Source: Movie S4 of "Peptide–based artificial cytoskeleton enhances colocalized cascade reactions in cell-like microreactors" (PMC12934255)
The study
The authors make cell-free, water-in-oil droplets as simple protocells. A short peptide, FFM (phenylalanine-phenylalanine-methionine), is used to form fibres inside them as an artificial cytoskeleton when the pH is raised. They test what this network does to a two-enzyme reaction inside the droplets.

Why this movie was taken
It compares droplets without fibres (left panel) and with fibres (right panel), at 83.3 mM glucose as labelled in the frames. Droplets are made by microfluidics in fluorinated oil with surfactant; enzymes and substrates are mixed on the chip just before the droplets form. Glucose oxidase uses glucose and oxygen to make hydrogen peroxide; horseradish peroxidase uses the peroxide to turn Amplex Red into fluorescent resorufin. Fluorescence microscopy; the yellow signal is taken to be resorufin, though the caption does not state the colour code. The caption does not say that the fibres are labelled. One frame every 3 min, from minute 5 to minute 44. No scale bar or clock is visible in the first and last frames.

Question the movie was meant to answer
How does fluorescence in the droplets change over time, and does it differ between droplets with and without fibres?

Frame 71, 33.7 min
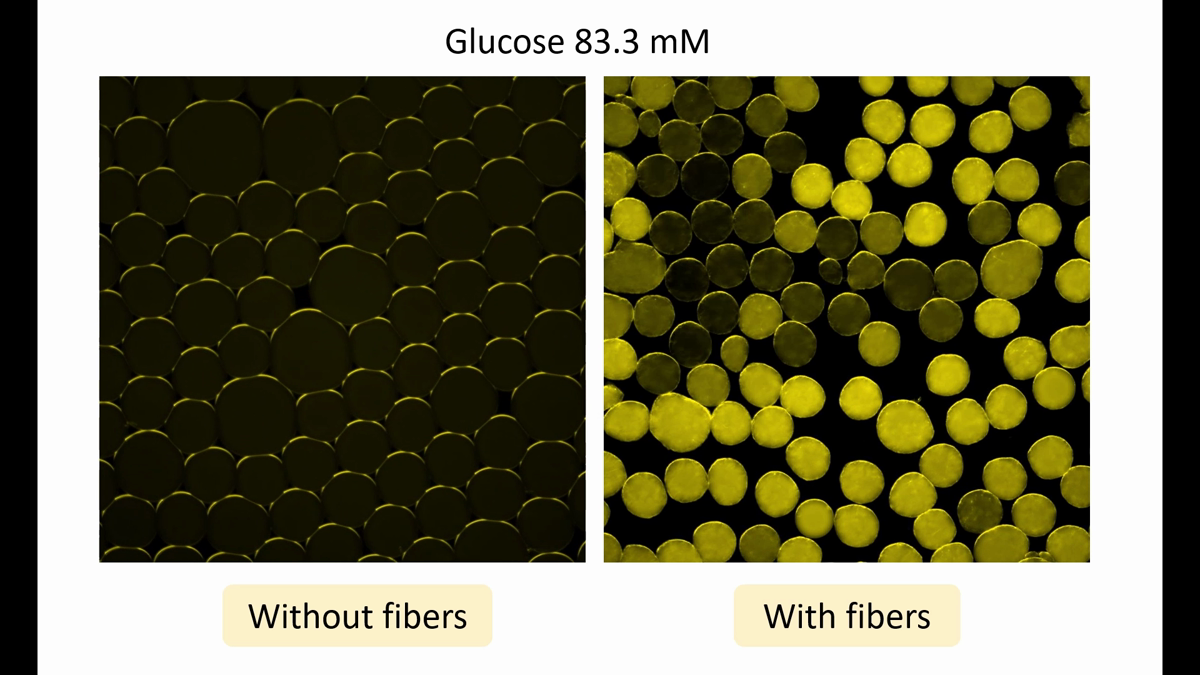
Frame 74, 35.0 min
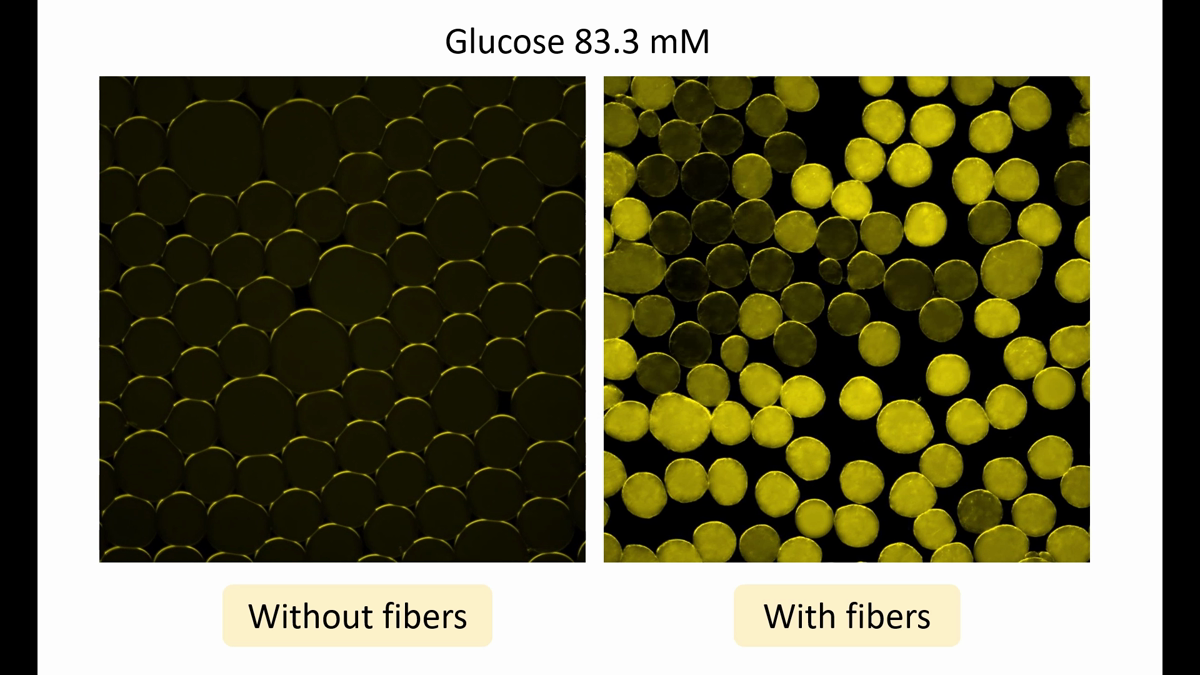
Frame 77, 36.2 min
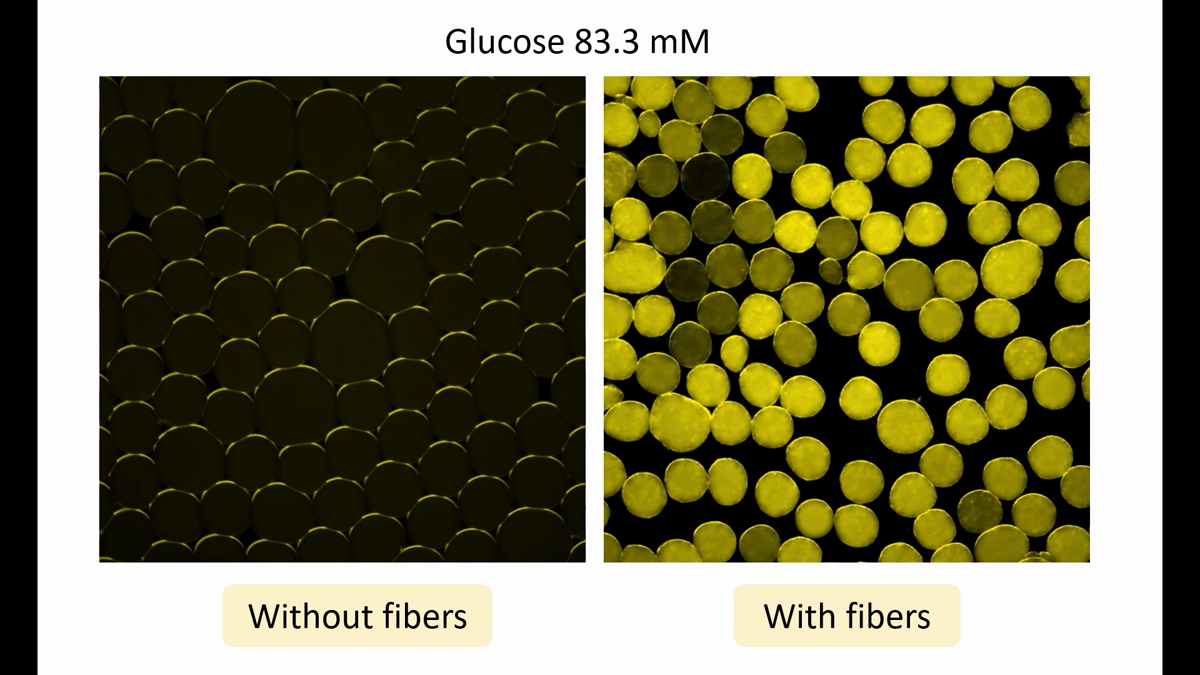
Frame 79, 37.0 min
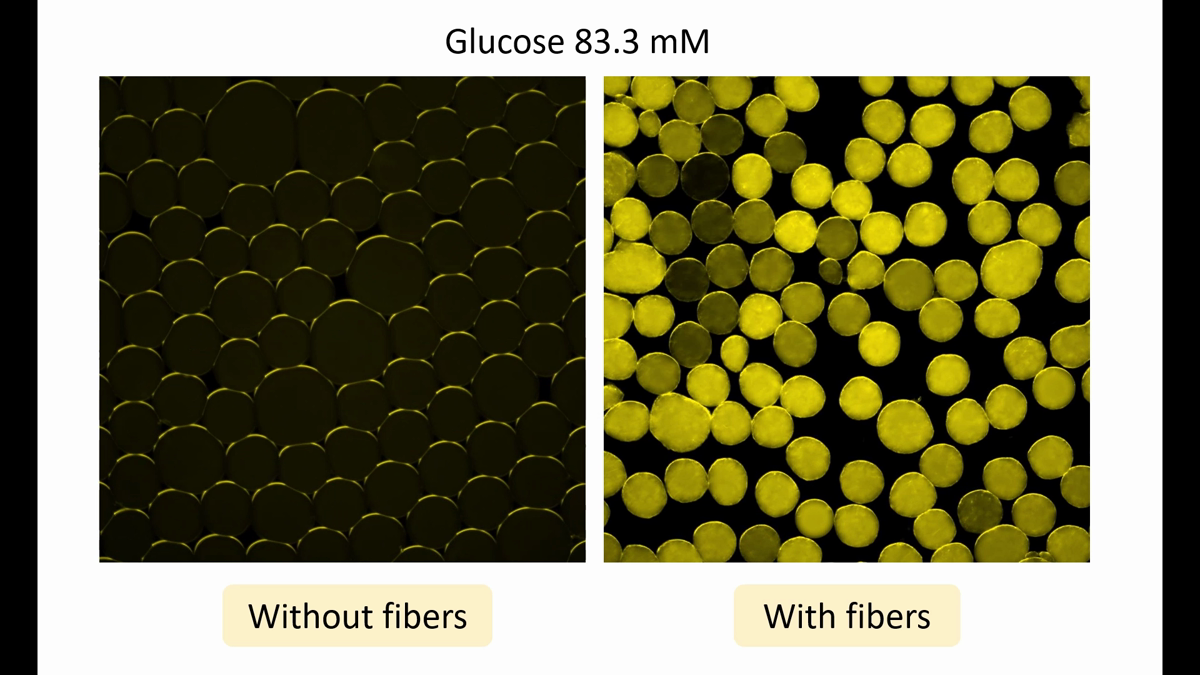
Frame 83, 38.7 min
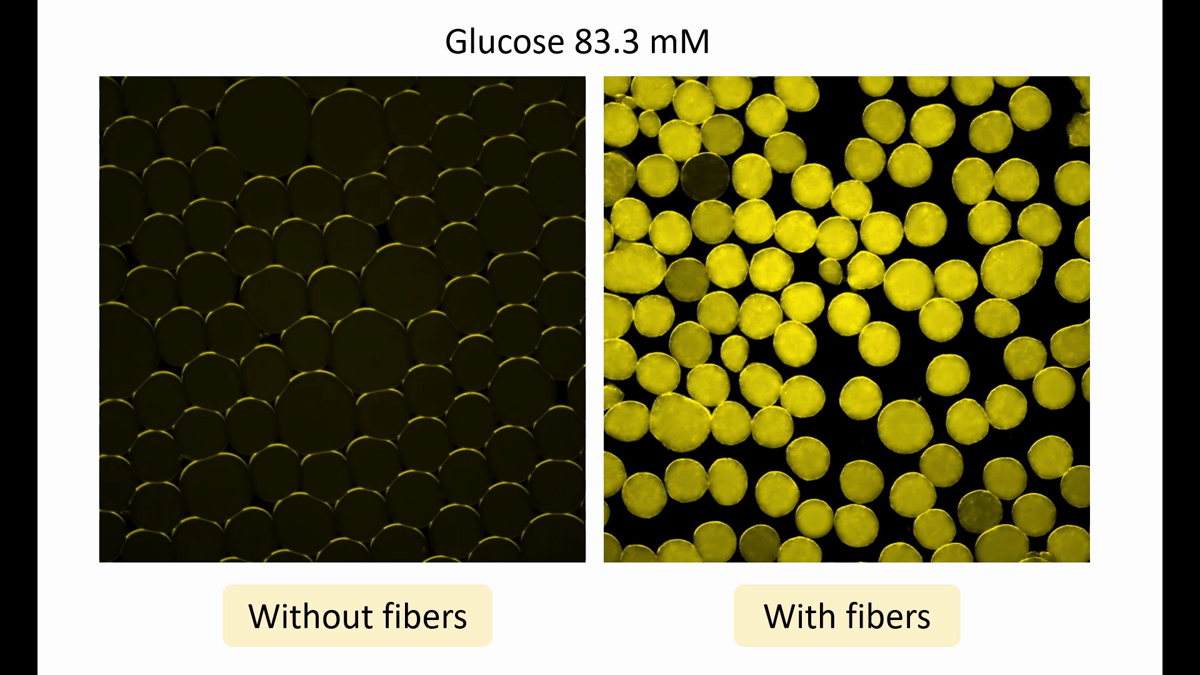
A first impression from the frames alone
Signal loss seems to follow the order of switching on, so neighbours under the same light fade differently. Seen: the two trio leaders, first to become bright (by about 22.7 min), hold until roughly 35 min and then become visibly dimmer than the third member that lit one or two images later and touches or nearly touches them. Droplets nearby that lit later stay brighter still. Start-bright droplets at the side edge and lower edge also end dimmer than their surroundings. Neighbours receive almost the same illumination, so bleaching by light alone predicts similar fractional loss. Established: excess peroxide with peroxidase can oxidise resorufin further to weakly fluorescent product. Inference: once Amplex Red runs out, continuing peroxide supply may start a second, dimming stage, making each droplet a pulse rather than a switch.

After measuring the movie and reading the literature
Droplets that light up first fade first
In artificial-cell droplets the glow fades in the order in which the droplets switched on, so touching neighbours dim at different rates; whether further oxidation of the dye or repeated light exposure causes it cannot be told from these movies.

The tests that would settle the cause (catalase after the plateau, varied light dose, resazurin absorbance, pH) cannot be run on these movies. What can be tested is the order of fading, and it holds with limits.

Droplets with peptide fibres light up one after another as resorufin forms. The movie has 14 images and the fibre panel is almost motionless. Leaving out droplets bright from the start, 38 were at least 9 min past switch-on at 35 min; their later loss follows switch-on order (rho -0.74), and 34 of 38 fade. In touching pairs the earlier droplet fades faster in 20 of 22 (3-5 min apart) and 24 of 24 (more than 5 min), and still in 15 of 16 such pairs when both were at least 12 min old. Shuffling times within small tiles gives p = 0.0005. At 200 mM glucose, touching pairs over 1.5 min apart agree in 33 of 33.

The limits are real. Pairs 1.5-3 min apart show nothing (6 of 12). Among the 21 droplets at least 15 min old the order is not significant, because the rate levels off near 1.4 % per min. The reader's trio loses 14.5, 15.6 and 12.3% from the same image onward; most of its final gap is unequal peak brightness. Of three start-bright droplets only one fades steadily and one brightens.

The reader argued that neighbours under equal light should bleach equally. That fails: older dye has had more exposures, and dye still forming hides bleaching in younger droplets. A model with constant loss and fading supply fits closely; a growing-rate model wins only after penalising parameters (23 of 32 and 13 of 15 droplets). Bleaching therefore keeps about 38%.

Further oxidation stays slightly ahead at about 40%. The authors report the same fall in bulk and name oxidation; another paper states resorufin is oxidised to dark resazurin in acid; fading at equal age is faster at 200 mM and not evident at 5 mM, though exposures and objectives may differ. Acidification fits too. Dye leakage is fast with similar surfactant, but gaps between neighbours widen in 31 of 33 pairs.

The source paper plots a small late fall in its 200 mM average without comment. What is new is single-droplet timing of a known kind of signal loss. It warns that endpoint brightness understates early droplets.

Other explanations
1. Photobleaching, about 38%. The reader's argument against it fails: older dye has had more exposures, and residual conversion hides bleaching in younger neighbours, so bleaching also predicts larger net loss in older ones. For: supply plus constant loss fits well; one start-bright droplet falls near-exponentially at about 1.4 %/min, equal to the levelled-off rate; PMC7954804 reports rise then bleaching under continuous light. Against: constant loss alone is worst fitted (best in 4 of 32 S4 and 0 of 15 S3 droplets); the 13 oldest S3 droplets accelerate from 0.9 to 3.75 %/min (p = 0.0002); one start-bright droplet brightens under the same light. S5 is weak evidence: its 500 um scale bar suggests the 5x objective and lower irradiance.
2. Acidification by gluconic acid, about 12%. Weakly buffered (5 mM HEPES plus PBS from enzyme stocks); predicts the same age and glucose trends. pH not measured. Droplet texture unchanged (CV 0.037 to 0.034), which says little at this resolution.
3. Dye leakage between droplets, about 4%. Half of 2 uM resorufin transfers in 30 min with 4% PEG-PFPE2. But exchange should close gaps, and in 33 touching pairs where the earlier droplet was already dimmer the gap widened in 31. Neighbours' timing had a same-sign but non-significant effect (t = 1.7 in S4, 1.2 in S3), the direction leakage predicts.
4. Binding to fibres or scattering (authors' bulk alternative), about 5%. Not separable; Fig. S17 shows some bright droplets with little fibre signal.
5. Lamp, focus or display drift alone, about 1%. A shared dip at 20 min and step at 41 min exist, but age survives image-time fixed effects.

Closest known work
PMC12934255 (source, opened): nearest. Same dye loss after completion, in bulk, with the same proposed cause. New here: single-droplet timing and the order rule.
PMC8984872 (passages opened): states further oxidation of resorufin to resazurin in acid; no droplets.
PMC7954804 (passages opened): Amplex Red signal rises then bleaches under continuous light; no droplets.
PMC6778136 (passages opened): resorufin transfer between droplets; no reaction.
PMC5196434 (abstract only): GOx-HRP kinetics; not about fading.
PMC6718592 (opened, no match).
Seven searches found no report of switch-on-ordered fading among droplets; open-access titles and abstracts only.

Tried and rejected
Clock or position alone sets fading: rejected. Neighbours as peroxide sinks: not significant beyond own timing. Constant first-order loss alone: worst fit. Constant loss plus supply: NOT rejected. Droplet size effect: none (rho -0.16, p = 0.35). Texture change: none. The S4 regression in a check (n = 34, start-bright included) gave own-timing t = -1.4 alone and -2.1 with neighbours; a check shows rho -0.50 for the same 34 and -0.66 once start-bright droplets are left out, so that null depended largely on them. Early segmentations that merged droplets were discarded. S5 droplets were too small to follow singly.

